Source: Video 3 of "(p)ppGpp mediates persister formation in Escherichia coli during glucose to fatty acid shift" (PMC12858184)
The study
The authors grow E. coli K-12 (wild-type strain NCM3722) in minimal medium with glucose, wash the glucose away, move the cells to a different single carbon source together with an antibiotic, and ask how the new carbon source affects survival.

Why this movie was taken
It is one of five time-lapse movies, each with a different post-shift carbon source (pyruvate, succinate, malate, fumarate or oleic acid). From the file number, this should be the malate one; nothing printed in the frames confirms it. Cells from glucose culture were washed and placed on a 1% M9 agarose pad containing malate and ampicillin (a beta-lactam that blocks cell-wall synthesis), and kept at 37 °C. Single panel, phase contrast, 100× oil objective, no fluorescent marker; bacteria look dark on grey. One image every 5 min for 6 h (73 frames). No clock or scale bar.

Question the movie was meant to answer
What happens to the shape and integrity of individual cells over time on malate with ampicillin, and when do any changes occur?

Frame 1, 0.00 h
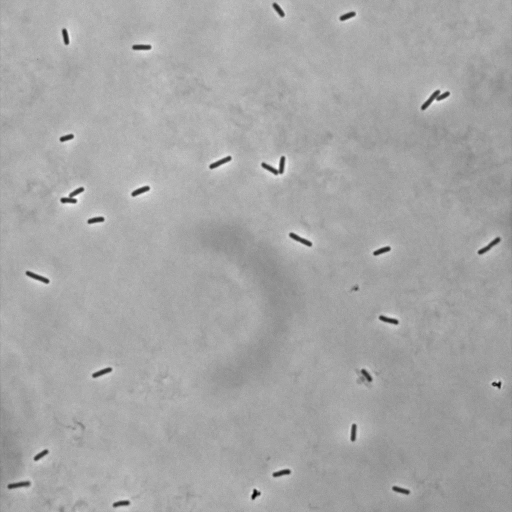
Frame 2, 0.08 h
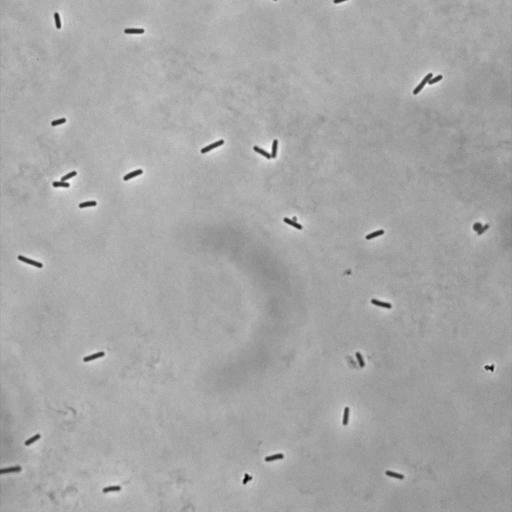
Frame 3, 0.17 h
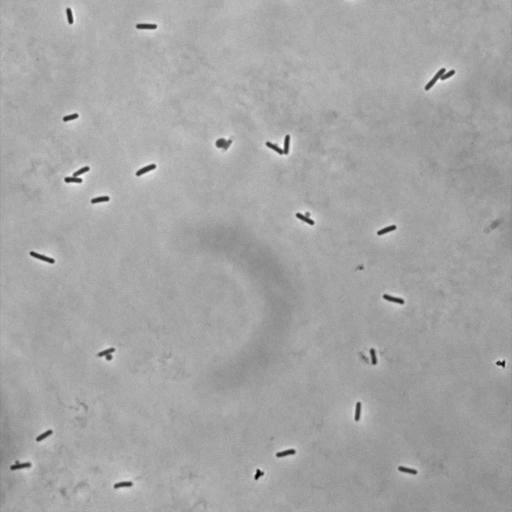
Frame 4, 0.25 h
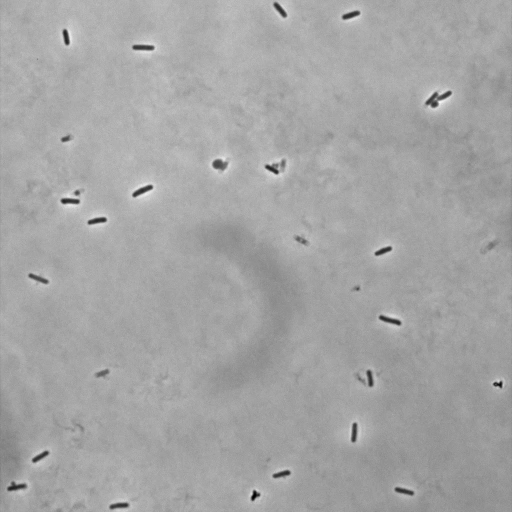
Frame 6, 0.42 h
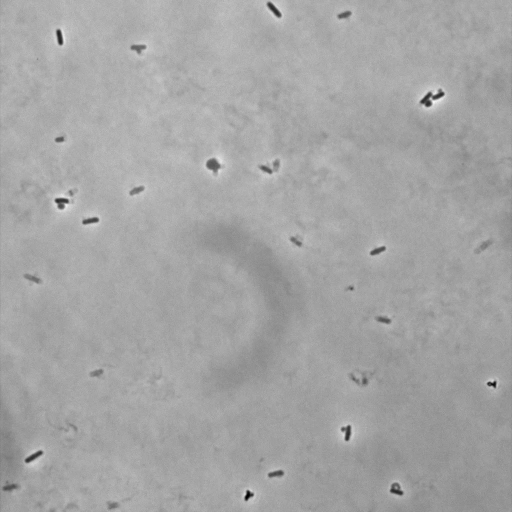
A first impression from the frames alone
Growth continues without a visible lag after glucose removal, and mass lysis follows within about 30 min. Seen: rods still dense and straight at 0.25 h had lengthened by about 10-16% since 0.00 h, and most of the field is bulged, ghosted or collapsed by 0.50 h. Established: glucose-to-gluconeogenic shifts often cause long lags, and beta-lactam lysis depends on growth and wall synthesis. A dicarboxylate shift was therefore expected to protect cells. Inference: cells either use presumed malate at once or live on carry-over glucose, glycogen or precursor pools long enough to be killed. The notes report much later elongation and lysis in the succinate movie, which makes this a possible split between two closely related C4 acids. The carbon source is inferred only from the file number.

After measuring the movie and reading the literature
Bacteria moved to malate elongate, then lyse quickly
In one field of E. coli washed from glucose onto malate plus ampicillin, 11 of 13 measurable rods were lengthening in the first 15 minutes of recording and 19 of 20 tracked rods had lost their intact dense form by half an hour, the exception being a rod that did not grow.

What cannot be tested comes first: there is no no-carbon pad, no drug-free movie, no second malate field, and the delay before frame 1 is not given. Malate as the fuel, a true absence of lag, and growth as the cause of lysis are therefore inferences.

The observation holds in this one field. Isolated rods lengthened 10-16% in 15 minutes at near-constant width and darkness, while two specks and one rod did not change. The median rate was 0.51 per hour; 11 of 13 rods grew and two did not, with no slow first step. Nineteen of twenty tracked rods lost intact dense form by 0.50 h, median 18 minutes. Some of these were bulged or dim and not yet ghosts, and three were lost too early for growth to be seen. The one rod intact at six hours is the one that did not grow; its viability is unknown.

The other movies, one field each, give slower growth and later loss: pyruvate 0.39 per hour, 28 minutes (small n); fumarate 0.22, 52 minutes; succinate under 0.1 at first, then 0.2, 145 minutes. Oleic acid rods did not elongate. The order fits the known link between growth and beta-lactam lysis, but it rests on four fields.

The interpretation is partly right. Cells are growing when recording starts, and the oleic acid movie speaks against a general carry-over reserve, without excluding one here. 'No lag' goes too far: a ghost is already present in frame 1, and the paper's 1-4 h runs from a different zero.

The expected protection is not what the paper reports: it infers quick resumption of growth and plots malate as the fastest early kill, about three logs at 2 h. Fumarate, however, shows almost no killing at 2 h. That also counts against a clean malate-succinate split: fumarate is slowest in liquid but lyses well before succinate on the pad. Kotte and colleagues found mostly dormant cells after such shifts, and a later note blames cold washes, though this study washes cold too in its liquid assay.

I judge this a single-cell view of a result the paper already gives in bulk. What is left over is the rate, the early timing and one intact rod. The lag-time plot (Fig S1) could not be displayed, so the paper's own malate lag remains unread.

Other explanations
1) Carry-over glucose, glycogen or precursors fuel the first 15 min (about 20%, alone or as main contributor). For: only about 13% growth is needed; microscopy Methods say just 'washed', the liquid assay three ice-cold washes. Against: no such growth in oleic acid, little in succinate. Not excluded: washing may differ by day, oleic acid may itself inhibit growth, no no-carbon pad.
2) A lag was hidden before frame 1 (about 50%; compatible with Claim B, but it defeats 'without a lag'). For: unrecorded mounting delay, ghost in frame 1, and the paper's '1-4 h post-shift' against 18 min from frame 1 here. Not testable.
3) A real malate-versus-succinate metabolic or uptake difference (about 20%). For: malate kills faster in bulk at 2 h, about -3.1 against -1.5 log. Against: fumarate rods are lost at 52 min and succinate at 145 min on pads, yet in liquid fumarate is slowest, about -0.2 log at 2 h. One field per carbon confounds carbon with day, pad and delay; the succinate movie has a brightness or focus jump between frames 4 and 5.
4) Swelling, focus or thermal artefact (under 3%): near-constant width and darkness and three static objects speak against it.

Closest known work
Nearest: PMC12858184 (source, opened): same shift and drug; reports quick growth resumption, lysis, and malate as fastest early bulk kill. Left over: single-cell rate, loss about 18 min after frame 1 (paper: 1-4 h post-shift, different clock zero), one intact non-growing rod.
PMC4299493 Kotte 2014 (opened, passages): glucose to malate, succinate or fumarate; small growing fractions (malate 0.049, succinate 0.017, fumarate 0.001), rest dormant and tolerant. Differs: here 11 of 13 malate rods grow.
PMC7510564 (opened, passages): attributes much of the Kotte/Basan difference in lag and heterogeneity to cold, starving washes; this paper's assay also cites Kotte's protocol yet cells grow, so the wash account does not explain everything.
PMC10333910 (opened, passages): lysis probability rises with elongation; lysis rate proportional to growth rate under beta-lactams. Same logic, other conditions.
PMC11575164 (opened, passages): same group; lysis of log-phase glucose cells, none after glucose to oleic acid.
PMC8738977 (opened, passages): lag model including NCM3722; no matching ampicillin experiment in passages read.
PMC8372035 (search opening only): single-cell beta-lactam lysis.

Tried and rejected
Focus or swelling artefact: rejected. Spliced frames: none in first 16. Pyruvate tracking failed twice on a large field jump between frames 1 and 2; rerun from frame 2 with a wider search, hence small n. Oleic acid lengths are noisier (10 px, crowded): IQR at 15 min 0.93-1.06, so growth of a few percent cannot be excluded, but a 13% median gain can. Fixed elongation threshold for lysis: not supported, medians 1.12 malate, 1.13 pyruvate, 1.20 fumarate, 1.48 succinate. Expectation that a dicarboxylate shift protects: against it for malate and succinate at 2 h, but fumarate does show little killing at 2 h. Within-movie correlation of growth rate and lysis time: not run.

